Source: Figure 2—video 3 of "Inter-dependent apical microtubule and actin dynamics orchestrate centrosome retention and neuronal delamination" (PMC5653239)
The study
The authors use live-tissue and super-resolution imaging of embryonic chick spinal cord to study microtubules and actin in the apical end-feet of neuroepithelial cells, and how newborn neurons detach from the ventricular surface.

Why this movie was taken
It is part of the basic description of untreated end-feet, viewed en face in cultured explants of electroporated neural tube. Scattered cells express EB3-GFP (green, tips of growing microtubules) and F-tractin-mKate2 (red, actin, including the sub-apical actin cable). It is a trail version of this kind of recording, made in software to follow EB3-GFP comets; green lines that build up probably show past comet positions rather than whole microtubules. Left: the whole imaging area. Right: one selected end-foot magnified, both channels (top) and GFP only (bottom). Frames are maximum intensity projections of deconvolved stacks, 2.6 s apart; the printed clock runs from 0.0 to 52.0 s. No scale bar is visible.

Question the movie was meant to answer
What paths do growing microtubule tips take within an end-foot, and how do these relate in position to actin?

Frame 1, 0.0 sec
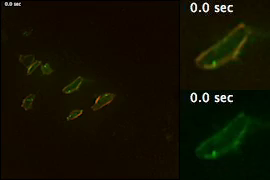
Neuroepithelial cells span the wall of the embryonic spinal cord, and each reaches the ventricle through a narrow apical end-foot. Adherens junctions hold neighbouring end-feet together, backed by a sub-apical actin cable that, in epithelia generally, bears tension and sets the shape of the apical surface. In these cells the centrosome typically sits at the apical surface as the base of a primary cilium and can nucleate microtubules. EB3 binds the growing plus end and leaves as the lattice matures, so EB3-GFP reports growing tips rather than whole microtubules. The experiment asks where those tips travel relative to the actin cable.

At the start, several end-feet are visible among unlabelled, and so unseen, neighbours. F-tractin outlines each as a closed or nearly closed rim, consistent with intact actin cables viewed from the ventricle. The magnified end-foot is elongated, with diffuse EB3-GFP inside, probably mostly unbound protein, and more signal along its periphery. Its brightest EB3 spot lies close to the actin rim near one narrow end. That spot could be a growing tip, several overlapping tips or EB3 at the centrosome; only movement will distinguish them. No path has yet built up, so direction of growth is still unknown.

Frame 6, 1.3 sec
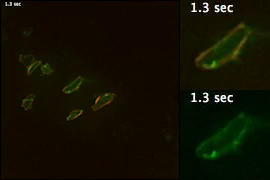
EB3 is now at more points along the periphery of the magnified end-foot, as expected if microtubules there are adding tubulin at their plus ends. Signal beside the original bright spot has broken into small puncta reaching toward the nearby narrow end, and another spot has brightened where the long side bends, both close to the F-tractin rim. In other vertebrate cells, plus ends typically grow a few tenths of a micrometre per second, so a tip would move only a short way in 1.3 s.

These puncta could be tips that have advanced, tips entering the imaged depth, or new growth, and one step cannot show direction. The first spot staying in place does not make it the centrosome either, because the trail display can retain a past position. The actin rim keeps its shape, so tip activity is changing against an essentially static cable on this timescale.

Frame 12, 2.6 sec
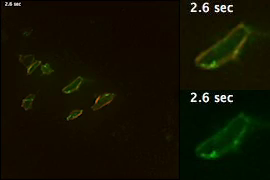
Growing plus ends seem to be filling in the actin-lined margin of the magnified end-foot rather than crossing its middle. Beside the original bright spot, the separate EB3 puncta have merged into a short, nearly continuous band that curves along the inside of the F-tractin rim toward the nearby narrow end. This fits one or more microtubules growing along the periphery, although the trail display would also join successive tip positions, and several neighbouring tips could look the same.

EB3 has also strengthened slightly at the corner of the opposite narrow end, so growth may not be confined to one site. The spot at the bend persists, with no clear path leading from it. The direction of growth is still unresolved, and so is whether the first spot is the centrosome. The actin outline is unchanged, so this redistribution of EB3 does not come from the end-foot changing shape.

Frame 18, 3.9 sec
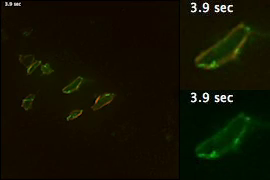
Plus-end growth now appears active at three separate places along the margin of the magnified end-foot. The EB3 band beside the original spot has brightened at its outer end, in the corner of the nearby narrow end. Because the newest signal lies farthest from that spot, this favours tips moving away from it along the rim, though weakly, since a second tip arriving at the corner would look the same.

At the bend, the EB3 spot has lengthened along the actin rim toward the opposite narrow end, the first hint of a path there. A distinct punctum has also appeared at that far end, where signal was faint. Its distance from the bend is roughly eight times the step that the tip beside the original spot takes in 1.3 s, so one tip could hardly have covered the gap, and it is probably a different microtubule, perhaps rising into the imaged depth. The centre still lacks a clear comet, and the F-tractin outline holds its shape.

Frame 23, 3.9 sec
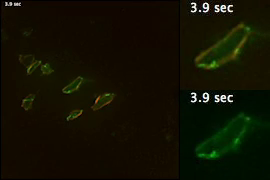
Nothing new can be read from the microtubules here: the clock is still at 3.9 s, and the EB3 signal in the magnified end-foot is the same at all three marginal sites, over an unchanged F-tractin rim. This is the same time point held on screen, so the stillness does not mean that growth has paused or that EB3 at these sites is stably anchored. The original spot gains no support as a centrosome from staying put.

Separate microtubules remain the likely source of the signals at the bend and the far end, because no path joins the two sites. With no scale bar, and with the clock advancing in 1.3 s steps although acquisitions are stated to be 2.6 s apart, tip speeds cannot be given in micrometres per second; distances can only be compared with the steps that tips take in this same end-foot.

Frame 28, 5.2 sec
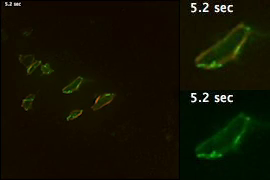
Microtubule tips now appear to be growing along the actin-lined margin on both sides of the original spot. In the magnified end-foot, EB3 has extended from that spot toward the bend, opposite the band that already ran to the nearby corner. Two tips leaving a shared source in opposite directions would produce this, which makes a centrosome or other nucleation site there somewhat more plausible. A tip arriving from the bend side, or rising into the imaged depth, would look the same, since the new segment appeared in a single step.

At the bend, EB3 has drawn out into a narrower, brighter streak hugging the F-tractin rim. This is a second successive step toward the opposite narrow end, so growth in that direction is now better supported. The streak does not clearly reach the punctum at that end, which persists. The actin outline keeps its shape, and no distinct comet crosses the middle, so the visible growth still favours the periphery.

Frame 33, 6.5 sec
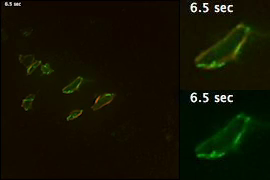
Microtubule growth is lengthening the path from the original spot toward the bend, in the direction its last step suggested. In the magnified end-foot, the EB3 band reaches slightly farther along the inside of the F-tractin rim, with the new signal at the end farthest from the spot. This second short advance favours a tip leaving the spot over one arriving from the bend, and so modestly strengthens the idea of a nucleation site there. It does not identify the spot as the centrosome, since a microtubule could simply pass through it.

The EB3 streak at the bend also gains a third, fainter step at its leading end, so a tip growing there toward the far narrow end is now well supported. At that end, EB3 has appeared at the second corner, beside the persisting punctum. The two corners lie several tip-steps apart, so this is more likely another tip rising into the imaged depth than the first one following the rim around the end. The actin outline holds, and new EB3 is still marginal.

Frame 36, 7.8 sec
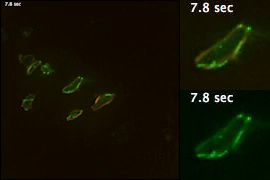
A microtubule tip is probably still growing from the original spot toward the bend. In the magnified end-foot, the EB3 band has gained a third short segment at the same end, and this segment curves with the F-tractin rim. Three successive advances make growth away from the spot the best reading of this path, and the curvature suggests that the actin-lined edge guides or confines the tip. They still do not show that the spot is the centrosome.

Ahead of it, the tip that left the bend advances again along the rim toward the far narrow end, its fourth step in the same direction. At that end, EB3 has brightened at both corners, through either new tips arriving or existing ones lingering.

A small EB3 punctum has also appeared inside the rim, toward the opposite long side, the first distinct candidate tip away from the margin. It appeared in one step with no path leading to it, so it may have risen into the imaged depth. Growth is therefore mostly, perhaps not exclusively, peripheral. The actin outline is essentially unchanged.

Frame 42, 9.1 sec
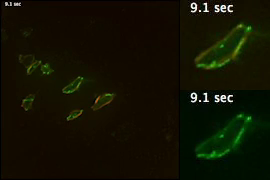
The microtubule tip growing from the original spot toward the bend has probably continued along the actin-lined margin. In the magnified end-foot, the EB3 band has lengthened for a fourth step, again at its leading end, and still follows the inside of the F-tractin rim. It is approaching the streak at the bend, so the two may soon look like one path even if different microtubules made them. That streak also lengthens again toward the opposite narrow end, continuing its steady run of steps, so two tips are probably advancing the same way around the edge.

The punctum inside the rim has persisted, brightened and lengthened slightly toward that same end. This makes a growing tip away from the actin more likely, though a tip still rising into the imaged depth, with its earlier position retained by the trail, would look similar. Growth is thus mainly, but probably not only, peripheral. The corner signals and the actin outline have barely changed.

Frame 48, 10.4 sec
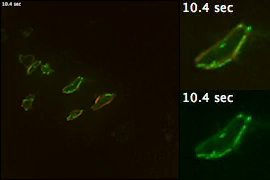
Two microtubule tips are probably still growing along the actin-lined margin, in the same sense around the end-foot. The EB3 streak from the bend has taken another step toward the far narrow end, leaving a gap of only a few steps before the corner punctum. Behind it, the band from the original spot has made a fifth advance and is now close to the bend. Both fronts advanced in the same interval and by similar amounts, about 3% of the end-foot's length per second on the printed clock, which favours at least two separate tips over one long run.

Inside the rim, the EB3 signal has grown larger and extended again toward the far end, close to the opposite long side. A second successive extension strengthens the case for a growing tip there, although nearby new tips could look similar. The F-tractin outline is unchanged, so these paths lengthen within a stable rim.

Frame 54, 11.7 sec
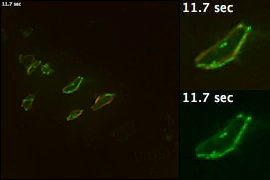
Growing plus ends have now traced an almost unbroken path along one whole long side of the magnified end-foot, close to the actin rim. The EB3 streak from the bend has advanced again and nearly closes the gap to the far-corner punctum. Behind it, the band from the original spot has come up to the bend and merged with the EB3 already displayed there. Because both fronts lengthened separately before meeting, this line is probably the work of at least two tips travelling the same way, and its continuity is not evidence for one long microtubule. The rear tip has followed the curve of the F-tractin rim as far as the bend, which supports guidance or confinement by the cell edge without showing direct contact with actin; whether it also rounds the bend is not yet shown.

Inside the rim, the EB3 signal has extended toward the far end for a third step, with its brightest point now at the front. A growing tip is therefore the best reading there, so not all growth hugs the actin. The F-tractin outline remains unchanged.

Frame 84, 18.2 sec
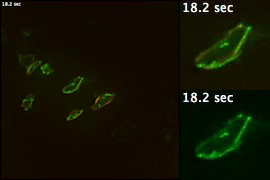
The rear microtubule tip reaches the bend of the magnified end-foot and probably runs a little past it instead of turning tightly with the actin. From about 14 s its EB3 arrives at the bend, then adds in small steps on the outer side, forming by 18.2 s a short second strand beside the line left by the first tip. The strand continues the earlier advances without a break, so the same tip is the simplest source, though another tip at a different depth could add to it. It lies outside the F-tractin line in projection, so peripheral growth need not be bounded by the cable. The first tip makes its last clear addition near the far corner at 13 s.

The interior EB3 signal also gains its last segment at 13 s and nothing in the next four time points, so that tip has probably stopped growing or left the imaged depth. At about 17 s, patches of EB3 appear on the opposite long side, strongest near the far corner; arriving together, they give no direction. At 18.2 s the corner of the near narrow end brightens sharply, after faint additions beyond the original spot, so a further tip has probably reached it along a route already displayed. Actin keeps its outline throughout.

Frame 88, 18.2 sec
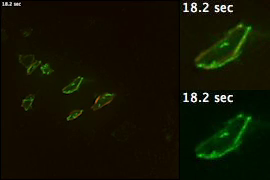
No biological time has passed: the clock stays at 18.2 s, and EB3 is unchanged at the bend, along the far long side and inside the rim of the magnified end-foot. This is one time point held on screen, so it cannot show whether the interior tip has stopped growing, and it adds nothing on the second strand at the bend.

The held view does allow a comparison with the nearest labelled end-foot on the side of the far narrow end. There, F-tractin is strongest along one stretch of a long side, while the brightest EB3 path runs along a different stretch of the margin, and a short EB3 streak lies inside. Tip growth near the edge therefore does not simply follow where actin signal is strongest. Probably the cell edge as a whole confines the tips, although the projection could hide differences in depth between the two.

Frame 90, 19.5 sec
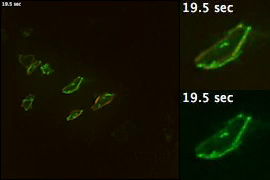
A microtubule tip may be starting a new path on the inner side of the bend in the magnified end-foot. The clearest EB3 added in this 1.3 s lies there, beside the line left by earlier tips and slightly toward the original spot. It is inside that line, whereas the strand built up to 18.2 s lies outside it, so a separate tip is likely. One step cannot show whether it grows away from the bend or toward it, or has risen into the imaged depth.

The faint EB3 on the opposite long side gains a little signal on the far-corner side of its main patch. That weakly suggests a tip growing toward that corner. The interior signal gains nothing, and its persistence does not show continued growth, because the trail display keeps old positions after EB3 has left. The same applies to the nearly complete line along the first long side, which records earlier growth more than current activity. The F-tractin rim holds its shape.

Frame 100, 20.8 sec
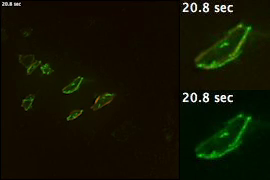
A microtubule tip is probably growing from the bend back toward the original spot, against the direction of the earlier tips on that side. In the magnified end-foot, EB3 inside the bend brightens strongly, and its newest signal lies farther from the bend than the addition at 19.5 s. Two successive steps away from the bend favour this reading, though a new tip rising into the imaged depth nearby would look similar. The strand is set slightly inside the earlier line, so tips running along this edge do not all use exactly the same course.

If the direction holds, microtubules on this side of the end-foot have mixed polarity. The interior EB3 signal gains nothing for another 1.3 s step, in keeping with a tip that has stopped growing or left the imaged depth. The faint path on the opposite long side gains only a trace toward the far corner, and F-tractin keeps its outline.

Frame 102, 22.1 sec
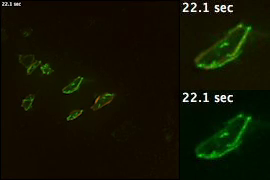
The microtubule tip leaving the bend takes a third step toward the original spot. In the magnified end-foot, the inner EB3 strand has lengthened by about as much as the other tips do in 1.3 s, and now stands out as a short spur. Its newest signal again lies farthest from the bend, so growth in that direction is well supported. The spur diverges slightly from the F-tractin rim, so the tip may be heading into the end-foot or simply running parallel to the edge a little inside it.

A tip growing from the interior out to the edge is now unlikely, since the signal began beside the bend. Faint EB3 also appears inside the end-foot between the spur and the opposite long side and at the rim of the near narrow end; both are single-step signals without direction. The earlier interior path adds nothing, and the actin outline is essentially unchanged.

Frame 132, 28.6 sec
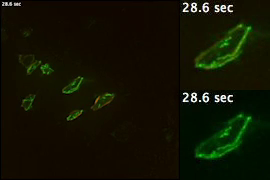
The microtubule tip from the bend keeps growing back toward the original spot, opposite to the earlier tips on that side. In the magnified end-foot, the inner EB3 strand lengthens at each of the five new time points and nearly reaches the spot, with each addition at the end away from the bend. It does not cross the middle: it runs roughly parallel to the F-tractin rim, set slightly inside it, at about the same pace as the forward tips. Microtubules along this edge thus probably have mixed polarity, so not all of them can have grown out from the original spot.

From 26 s, EB3 also advances again inside the rim toward the far end, close to the opposite long side. It starts beside the front of the older interior path after about 13 s without any addition there, so a new tip using a similar course is more likely than the first one resuming, though regrowth of the first is possible. From about 22 to 25 s, faint EB3 also steps along the rim of the near narrow end toward the corner of the band, perhaps another tip rounding that end. The actin outline is unchanged.

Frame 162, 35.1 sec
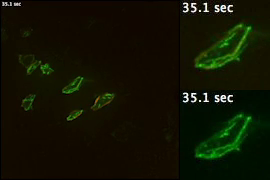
The microtubule tip growing back from the bend passes the original spot without ending there. In the magnified end-foot, its EB3 strand draws level with the spot at about 31 s, on its inner side, and continues toward the near narrow end by 32.5 s. The spot is therefore not where this microtubule stops. The interior tip also keeps growing toward the far narrow end: by about 31 s it has left a thin, straight strand beside the opposite long side but inside the F-tractin rim. It then adds nothing, so that tip has probably paused or left the imaged depth. EB3 along that long side near the far corner becomes more continuous.

At 32.5 s EB3 strengthens on the rim at the bend, at 33.8 s a spot appears just outside it, and at 35.1 s the outer end gains slightly more. A tip probably grew outward from the rim into a small protrusion, where F-tractin itself forms a short spur. Because depth is flattened, it could pass above or below the cable. From 32.5 s, faint EB3 also begins a separate streak outside the actin line, between the bend and the far corner. The actin rim keeps its shape.

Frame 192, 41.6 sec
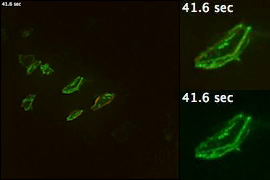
Several microtubule tips extend or reuse routes in the magnified end-foot, so its periphery probably carries several neighbouring microtubules rather than one line per side. Outside the main line between the bend and the far corner, the EB3 streak lengthens in small steps toward the corner up to 41.6 s. A tip growing that way is the likely reading, at roughly two thirds of the pace of the earlier tips. The streak could follow the cell edge at another depth, so its side of the actin cable is uncertain.

A new EB3 spot appears behind the interior puncta at 39 s, and the next two additions lie progressively toward the far end. A third tip has probably entered the interior route, growing in the same direction as the two before it. On the opposite long side, by contrast, EB3 adds from 39 s in steps toward the near narrow end. The backward tip's strand also reaches close to the near corner by about 38 s. The spot outside the bend gains nothing more, so its display is now only retained trail and that tip has probably stopped or left the imaged depth. F-tractin keeps its outline.

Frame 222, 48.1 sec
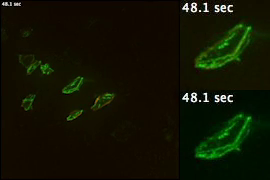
Microtubule tips add a last set of short segments at 42.9 s, and then almost nothing new registers. In the magnified end-foot, the EB3 streak outside the main line takes another step toward the far corner, and EB3 on the opposite long side extends farther toward the near narrow end, so those two tips were still growing. The near corner also brightens. For the next three time points no path changes, and at 48.1 s only a faint trace appears inside the rim near the far end.

This does not mean that growth has stopped. The display keeps the brightest signal each place has reached, so tips on covered routes, or dimmer than earlier ones, would add little. In the same recording shown without trails, bright EB3 spots are still present near both narrow ends. Much of the centre still has no path, which supports tip growth mainly near the edge with a minor interior route. Whether the original spot is the centrosome remains unresolved. F-tractin keeps its outline, so the actin rim has been a stable boundary throughout.

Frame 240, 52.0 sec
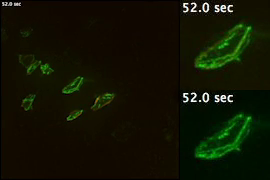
A microtubule tip may be crossing the end-foot near its far end. In the magnified end-foot, very faint EB3 continues the trace seen at 48.1 s, stepping at 49.4 and 50.7 s from the opposite long side toward the first one. The same recording shown without trails has a spot moving along this course, so the trace is probably a real tip too dim to mark the trail strongly. Near the other narrow end a little EB3 is added at the rim at 52 s. The other paths stay the same; tips on covered routes would be hard to see, so growth elsewhere need not have stopped.

By the end, the accumulated trail shows tips running mainly along the edge, close to the F-tractin rim, with a minor route inside it and growth in both directions on at least one side. The cell edge probably guides or confines them, but nearness in a projection does not show that microtubules bind the actin cable. Because EB3 reports growing tips only, stable microtubules crossing the centre would go unseen. The actin outline is unchanged.

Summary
Neuroepithelial cells meet the ventricle through apical end-feet, each outlined here by an F-tractin rim. Within them, EB3-GFP marks growing microtubule plus ends, whose accumulated trail records routes rather than whole microtubules. In the magnified end-foot, tips first appeared at separate marginal sites (0–5 s). From about 4 to 13 s, at least two tips travelled the same way, tracing one long side from a bright spot near one narrow end, around a bend, to the far corner; the rear one reached the bend at about 14 s and ran slightly outside it. From 19.5 to about 32 s, another tip grew back from the bend and passed the original spot, so this side has mixed polarity. An interior route was used by probably three tips, all toward the far end (7.8–13, 26–31 and 39–42 s). Near 34 s a tip probably entered a small protrusion at the bend, and from 32.5 to 43 s a slower one moved outside the main line toward the far corner. On the opposite long side, EB3 stepped toward the near narrow end at 39–43 s. Little registered after 43 s, partly because the display favours earlier, brighter tips. The actin outline stayed stable. The centrosome was not identified.

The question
The movie answers it in part. Growing tips mainly follow the end-foot's periphery, close to the sub-apical actin rim, in long curved paths; 11.7 s shows this along one side and 52.0 s around most of the edge. Most advance about 3% of the end-foot's length per second on the printed clock. A minor route runs inside the rim, while much of the centre has no path. Growth is bidirectional on one side (forward to about 18 s, backward from 19.5 s). Whether tips touch actin, or run above, below or inside the cable, is unresolved because depth is projected; some EB3 paths lie outside the F-tractin line. Trails hide reused routes and dimmer tips, and one magnified end-foot cannot establish how general the pattern is.

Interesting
First, tips grow in opposite directions along the same margin (4–18 s versus 19.5–32 s), and the backward one runs past the original spot. In the same recording without trails, that spot drifts toward the near narrow end and fades by about 10 s, so it may be clustered tips rather than an anchored centrosome; in another end-foot with a marked centrosome, EB3 tips surround a central spot. Confidence is moderate to high for the directions and low for the source. A centrosome marker in this same view, or regrowth after cold depolymerisation, would test it.

Second, EB3 steps from the rim to just outside the bend at 32.5–35 s, where F-tractin shows a small spur from 0.0 s. In this tissue, sub-apical lateral protrusions contain F-tractin, and EB3 comets run from base to tip in most of them [PMC8995095], so this may be such a protrusion. Confidence is low to moderate, since no membrane is labelled. A membrane label with fast volumetric imaging would help.

Third, in the neighbouring end-foot, the strongest F-tractin and the brightest EB3 path lie on different stretches of the margin. Local actin amount may therefore not set the route. Confidence is low to moderate, from one cell. Correlating both signals across many end-feet, then acutely disrupting actin, would test this.

